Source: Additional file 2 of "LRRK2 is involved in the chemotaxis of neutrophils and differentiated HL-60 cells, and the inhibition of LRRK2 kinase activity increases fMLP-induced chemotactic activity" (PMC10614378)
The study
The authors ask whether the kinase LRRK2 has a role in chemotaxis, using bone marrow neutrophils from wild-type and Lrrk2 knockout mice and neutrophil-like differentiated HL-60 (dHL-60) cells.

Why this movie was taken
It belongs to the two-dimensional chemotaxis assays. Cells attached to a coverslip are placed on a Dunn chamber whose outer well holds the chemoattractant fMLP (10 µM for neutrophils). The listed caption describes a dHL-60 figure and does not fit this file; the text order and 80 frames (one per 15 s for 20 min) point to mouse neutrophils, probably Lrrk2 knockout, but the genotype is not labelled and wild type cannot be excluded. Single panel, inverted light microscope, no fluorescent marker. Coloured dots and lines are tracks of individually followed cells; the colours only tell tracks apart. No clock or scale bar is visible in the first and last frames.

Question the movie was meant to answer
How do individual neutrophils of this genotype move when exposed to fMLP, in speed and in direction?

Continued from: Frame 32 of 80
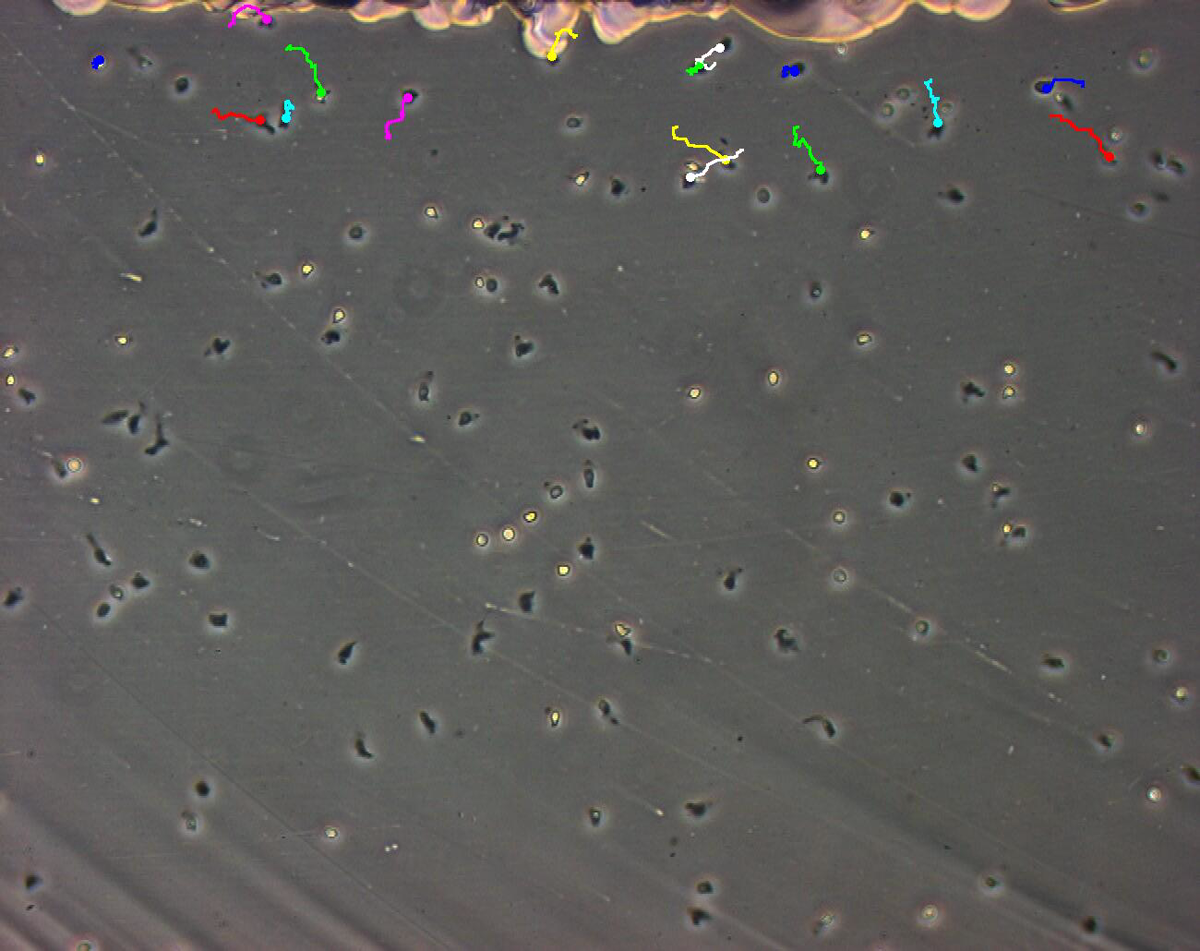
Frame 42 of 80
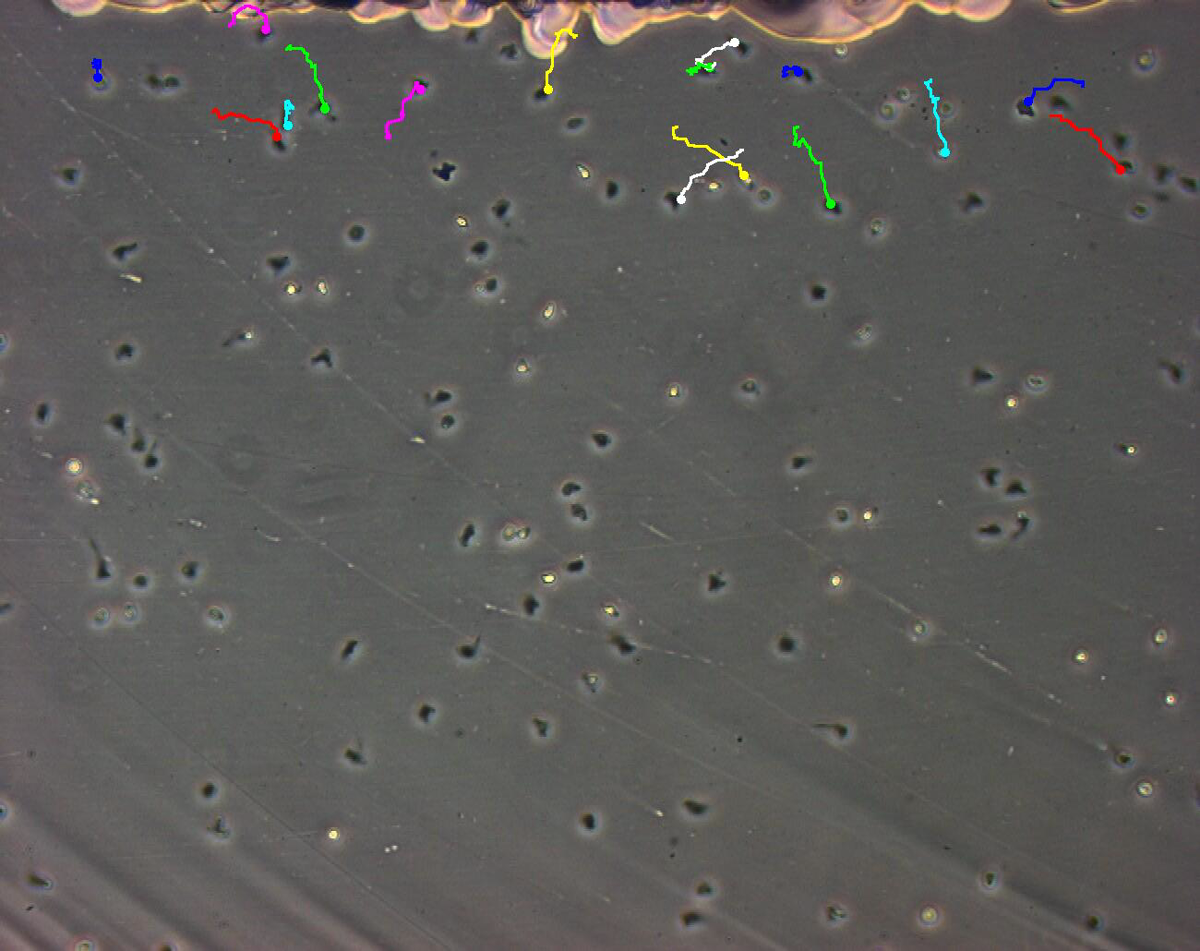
The neutrophils nearest the chamber edge sustain their heading, so the bias seen last time is more than a brief burst. Over 2.5 minutes most followed cells advance about half to one and a half body lengths away from the edge, including one that crawls clear of its irregular rim. Two slip along or back and a few barely move. Fronts here probably now persist for minutes, as a growing fMLP gradient would favour. However, cells far from the edge shift little and in mixed directions, and the edge itself might limit movement the other way.

Rounding does not stop travel. Two mid-field cells pull in their lobes, become compact and still move about a body length away from the edge, while another compact cell goes further toward it before spreading. Two others spread, slide about a body length along the edge, then round again. Adhesion and contractility probably cycle within minutes, independently of heading.

Two mid-field neighbours converge and stay touching as a nearby cluster separates, so contacts remain variable.

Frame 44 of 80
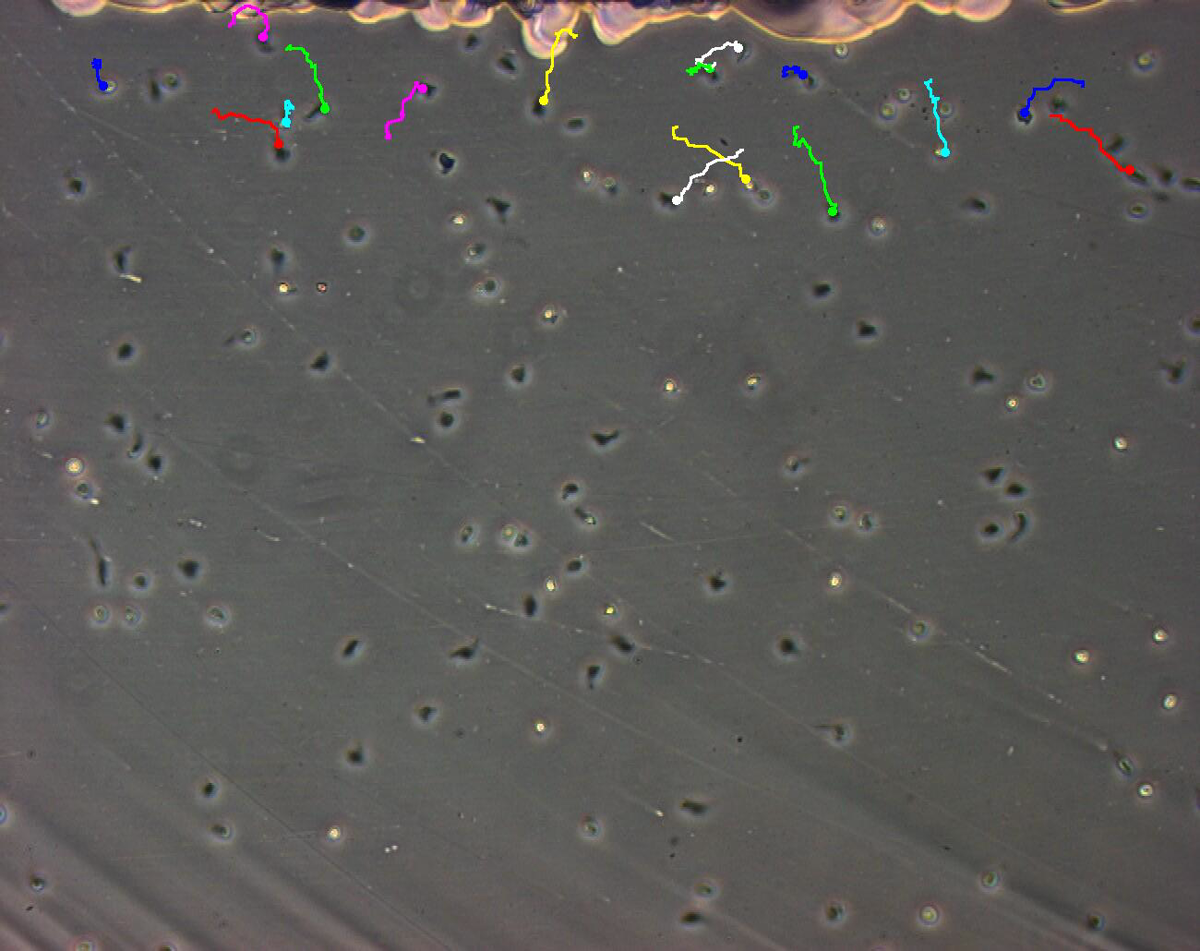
The neutrophils keep switching between thick and flat shapes within one or two 15-second steps, while those near the chamber edge hold their heading. Most followed cells that move gain a fraction of a body length away from the edge; a few barely move or slip sideways. That fits the earlier bias, but 30 seconds adds little to the case for chemotaxis.

In mid-field, one bright, ring-like cell spreads into a dark triangle within 15 seconds, then becomes more compact without rounding up. Another flattens only in the next step, while a third rounds up early and stays round. Opposite, staggered changes argue against focus alone and suggest that each cell times its own adhesion and contractility.

Spreading also need not produce a leading front: a compact cell extends opposing lobes parallel to the edge with little net travel, probably as two actin-rich protrusions compete. Nearby, the lower cell of a close pair stretches and draws slightly away from its partner, so that contact looks loose.

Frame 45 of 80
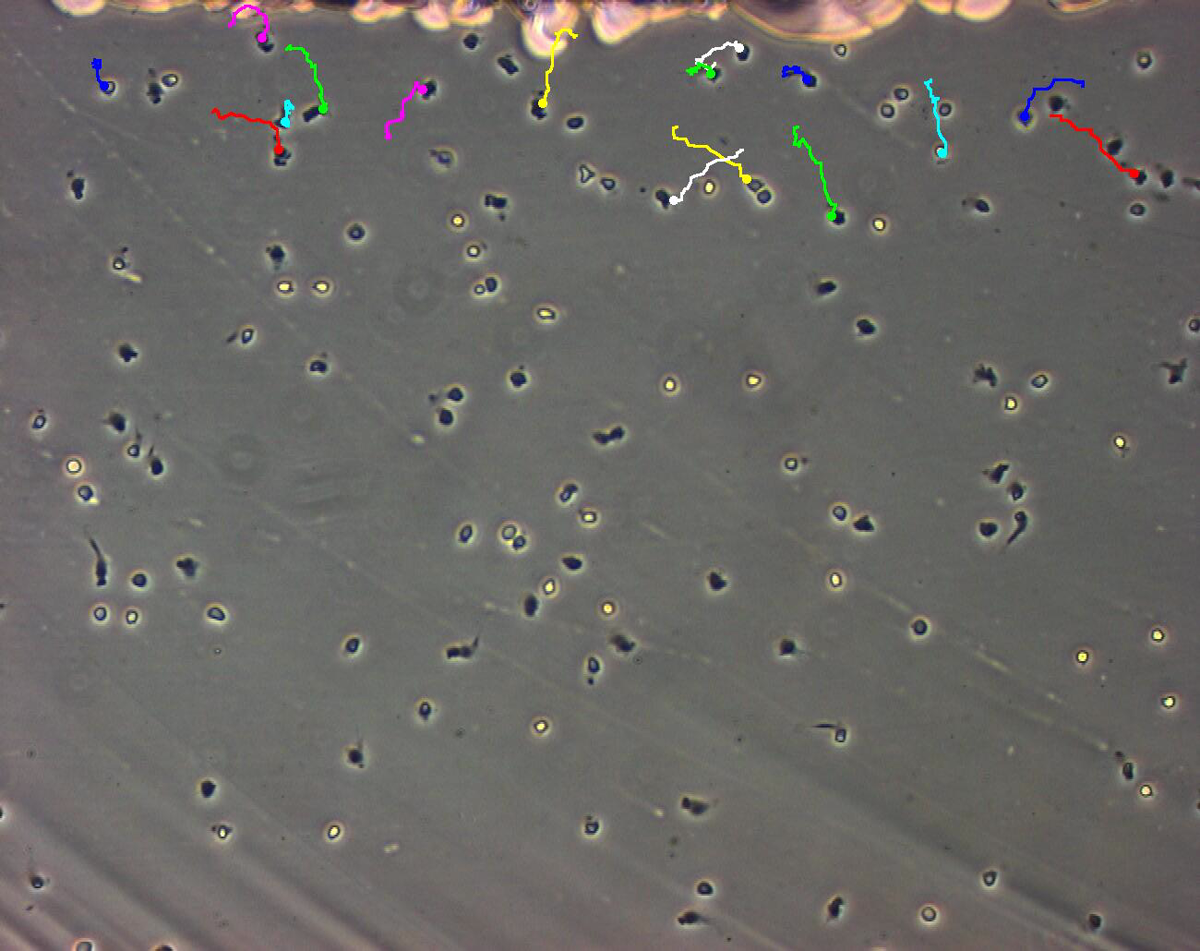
Most neutrophils keep the shape programme they already had, and the clearest change is in where each cell holds its rear. Focus has moved off the glass scratches and onto the cell bodies, so the widespread crisp rings are not new rounding.

Outlines still support real remodelling. One of two paired round cells becomes a dark, angular cell while its neighbour stays thick, so spreading remains cell-autonomous. In mid-field, an elongated cell resolves into a rounded body beside a small remnant, probably because myosin contraction pulled in the body while a rear adhesion held. A mid-field cell that had just flattened is still dark and flat in the new focus, which supports true spreading in the previous step. Other cells carry long, thin tails pointing in different directions, and one has several short projections, suggesting competing fronts.

Followed cells shift by only a small fraction of a body length, so the edge-side bias is neither strengthened nor weakened.

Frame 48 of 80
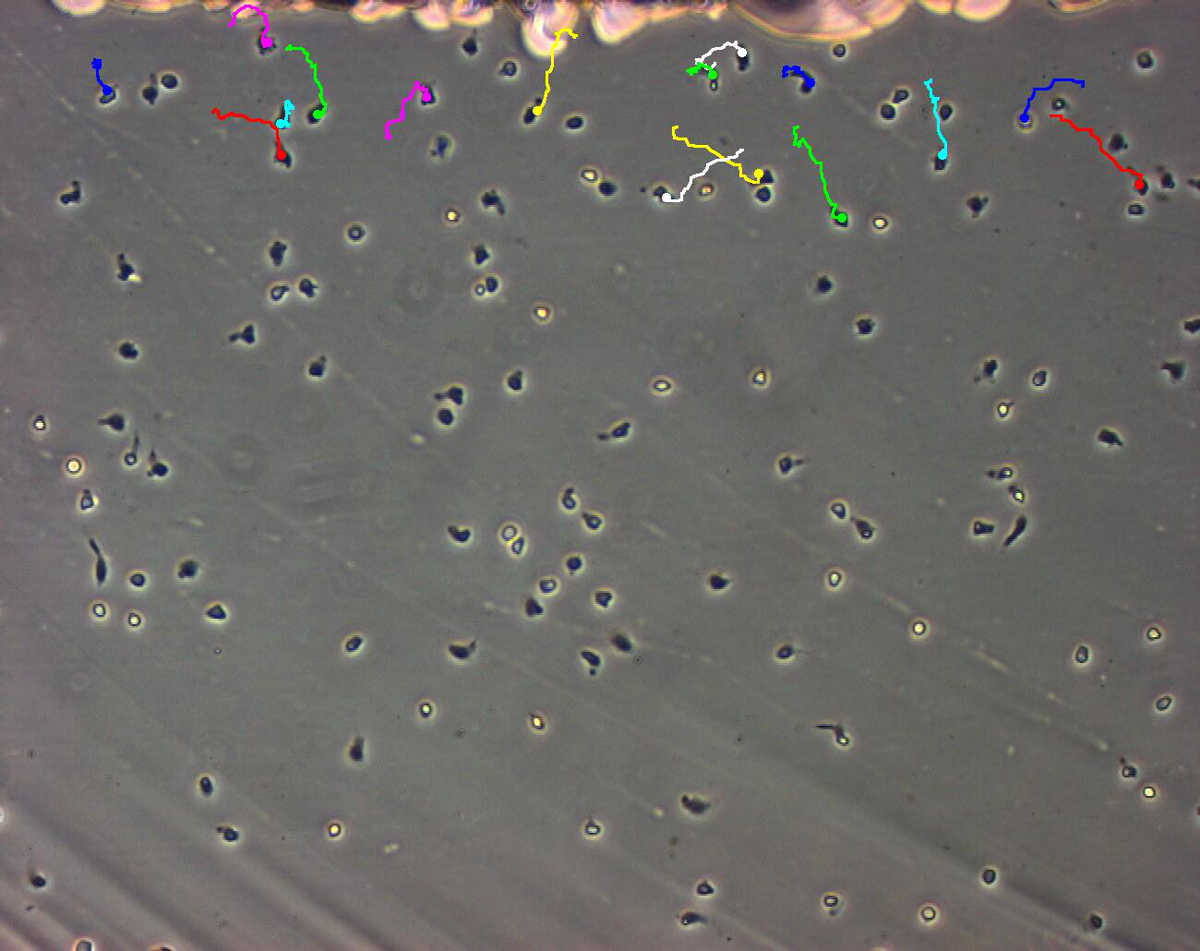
The neutrophils are mainly renewing their contact with the glass: over 45 seconds, more rounded cells spread than spread cells round up, with little travel. In mid-field several round, bright cells become dark and angular, some within 15 seconds and others over two steps. The two rounded neighbours nearer the chamber edge also flatten, one before the other. Meanwhile a few flat cells round up, including one near the tracked group that is already compact after 15 seconds. Opposite, staggered outline changes rule out focus as the sole cause and fit each cell running its own cycle of adhesion and contraction.

One two-lobed mid-field cell resolves within 15 seconds into a body with a thin tail and keeps that form, probably because one front won and myosin drew in the other lobe. Its body lies toward the chamber edge, against the earlier bias.

Followed cells mostly shift by a fraction of a body length. One advances along the edge, then turns slightly back while beside a neighbour, so contact may be deflecting it. The bias has not strengthened.

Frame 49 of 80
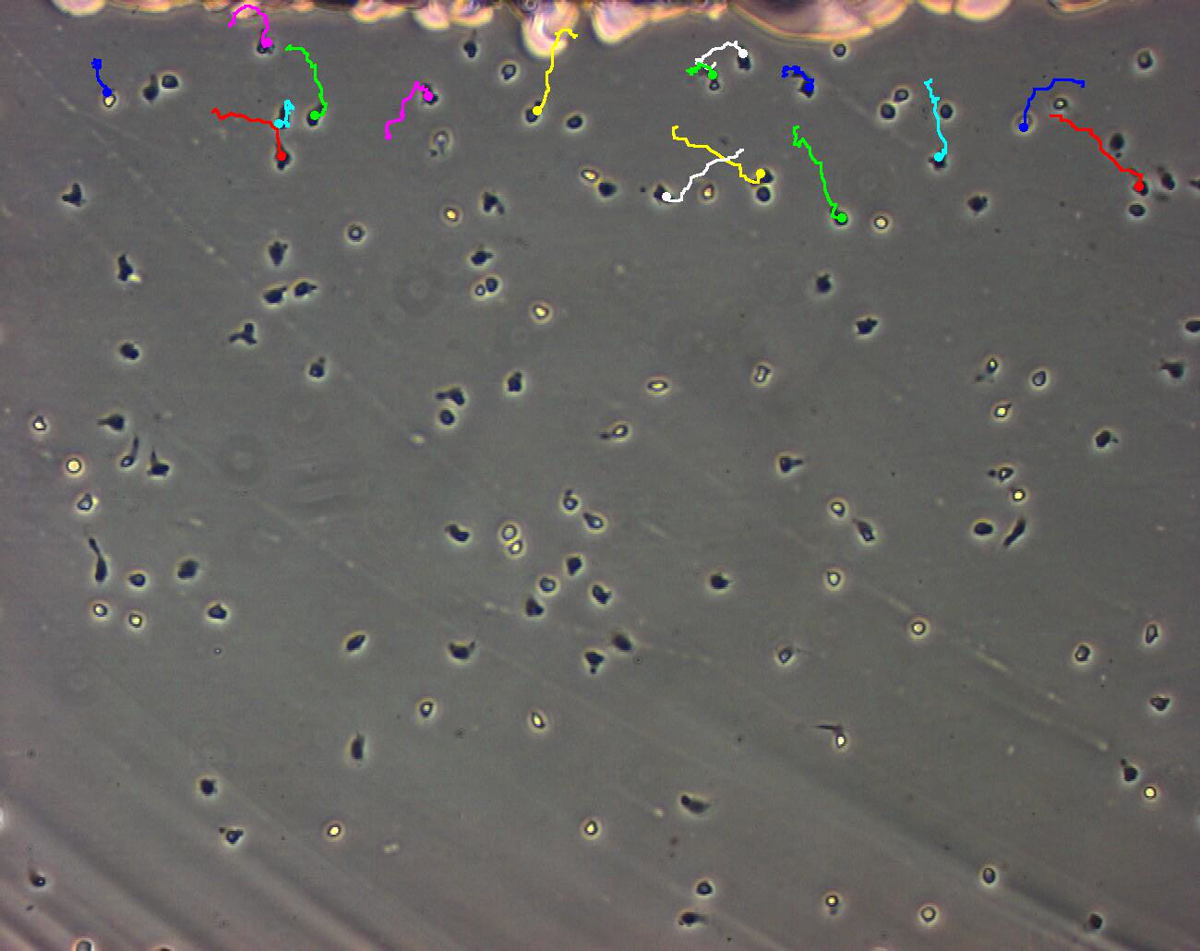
The neutrophils are contracting and spreading in roughly equal measure, so the excess of spreading in my last note did not continue. Several contracting cells thicken the body before releasing an extension. Two mid-field cells go from flat and dark to compact and bright within 15 seconds, yet each keeps a tail or remnant, probably because myosin contracts the cortex while a rear adhesion holds. Below one of them, a cell loses its short tail and becomes round, while a wedge-shaped neighbour smooths into an oval.

Other cells spread at the same time. One of two close neighbours nearer the chamber edge flattens from a ring, a ring-like cell with a long tail darkens along its length, and a bright round cell stretches into an elongated outline without fully flattening. These opposite changes again point to timing set within each cell.

Followed cells move only slightly, two of them away from the edge, and another rounds up almost in place. Directional bias is unchanged.

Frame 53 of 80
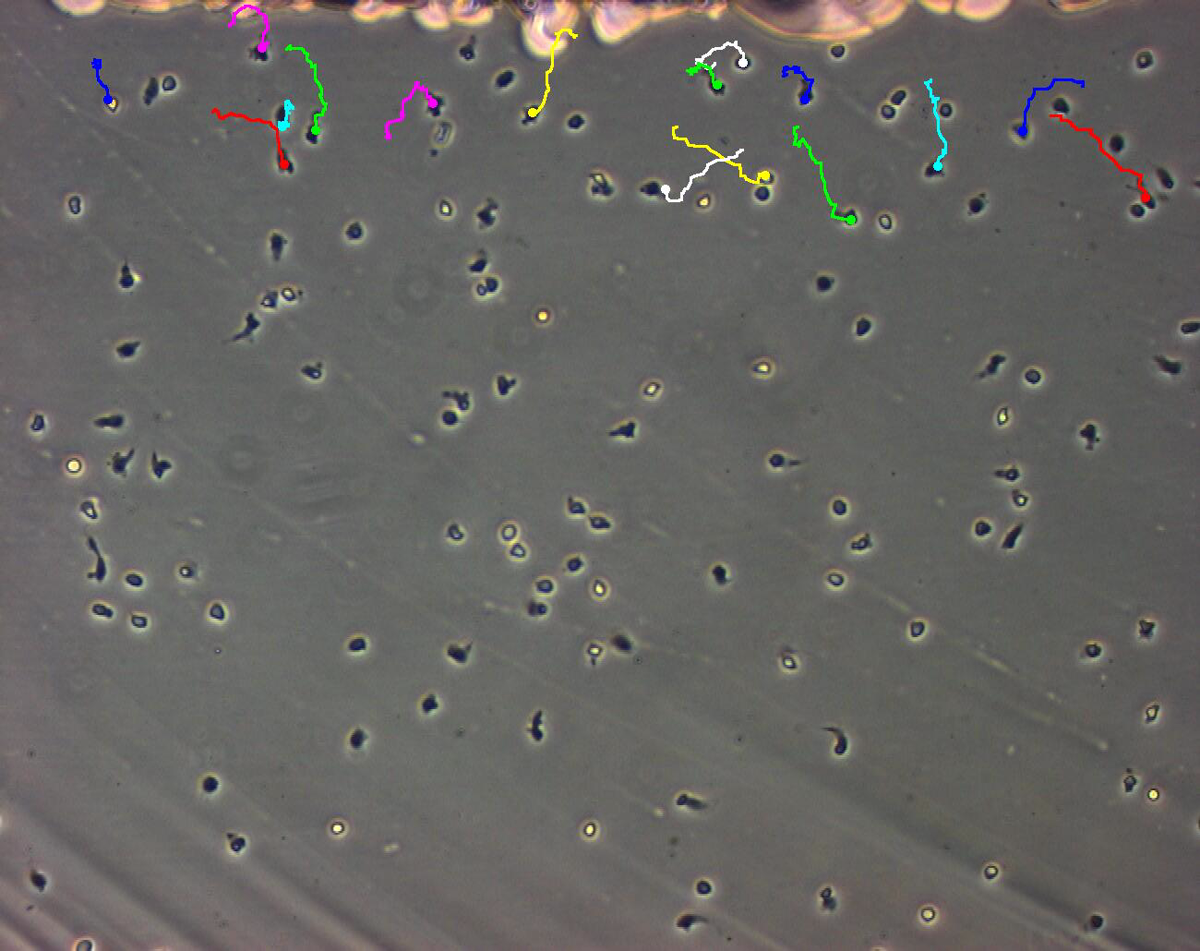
The neutrophils are again cycling adhesion while most of the followed ones keep gaining ground, and several spreading cells now reuse a rear they already had. In mid-field, a rounded body that had held its tail for at least 30 seconds flattens into a dark, wedge-shaped cell within the next 30. Farther from the chamber edge, a bright body with a thin side tail becomes a dark, curved cell. Rounding therefore need not erase polarity; probably a rear adhesion persists while cortical tension relaxes.

Another mid-field cell narrows from a broad wedge into a teardrop, its body advancing a fraction of its length along the edge while the tail trails, as expected when myosin contracts the rear. One followed cell rounds up and re-spreads within the minute with almost no net movement. Meanwhile, a neighbouring dark pair rounds up together and draws closer.

Most followed cells gain about a quarter to two-thirds of a body length away from the edge, while one slips mainly sideways and another slightly back. The bias near the edge therefore continues at about its earlier pace; chemotaxis remains unproven.

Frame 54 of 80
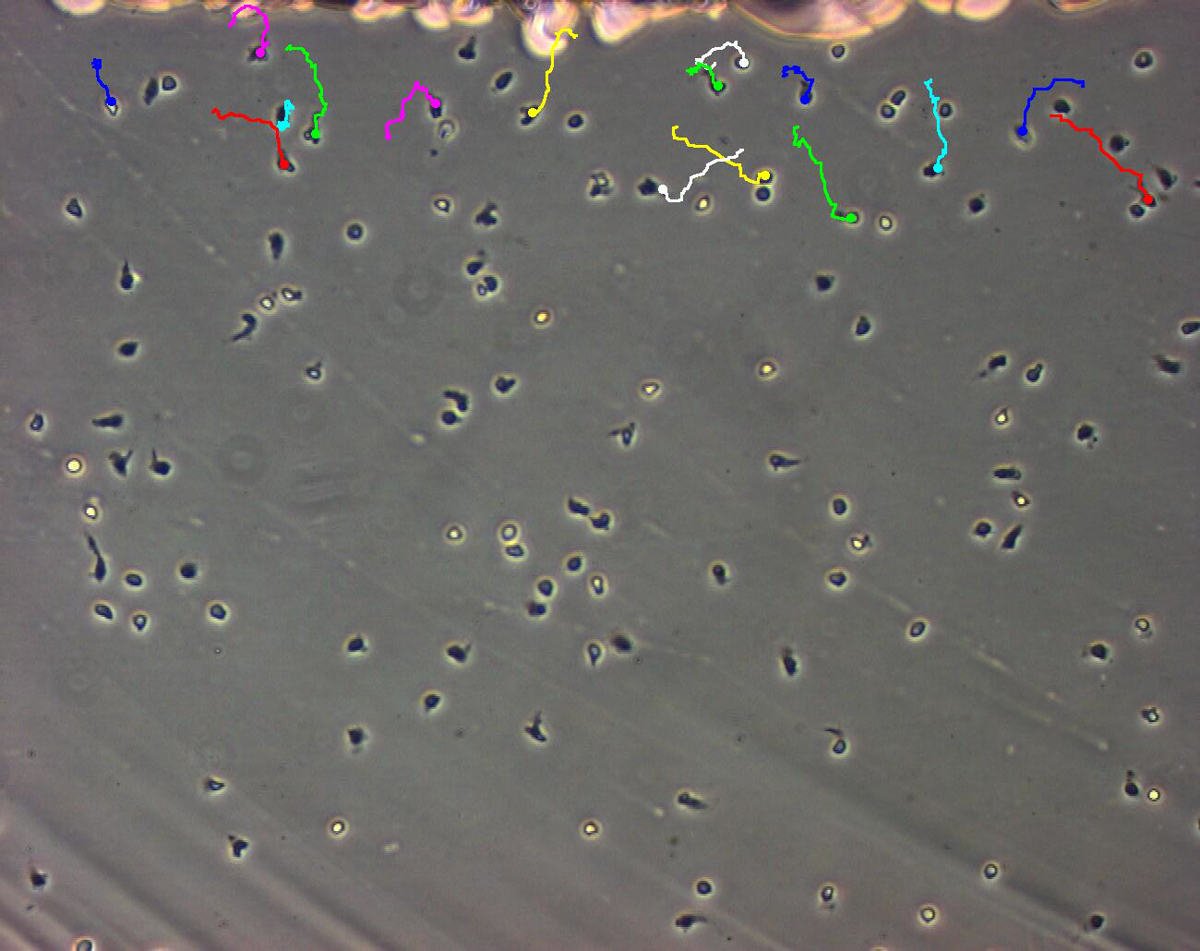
The neutrophils keep alternating between contraction and spreading with almost no travel, and the rear often outlasts the switch. The curved cell far from the chamber edge, which had just flattened, draws its body back into a ring within 15 seconds yet keeps its thin dark tail, joined by a narrow neck. Its spreading was therefore brief, but the persistent tail supports my idea of a stable rear adhesion, with myosin probably rounding the body.

Nearby cells do the opposite. A ring-like cell with a small remnant flattens into a dark, elongated shape almost in place, and two tailed bodies broaden into a bar and a wedge, taking up the earlier tail. An angular neighbour rounds up, while a lobed one becomes compact and leaves small specks beside it, probably pieces of a retracting rear or retraction fibres. These opposite changes cannot all come from focus.

Followed cells barely move, so directional bias is unchanged.

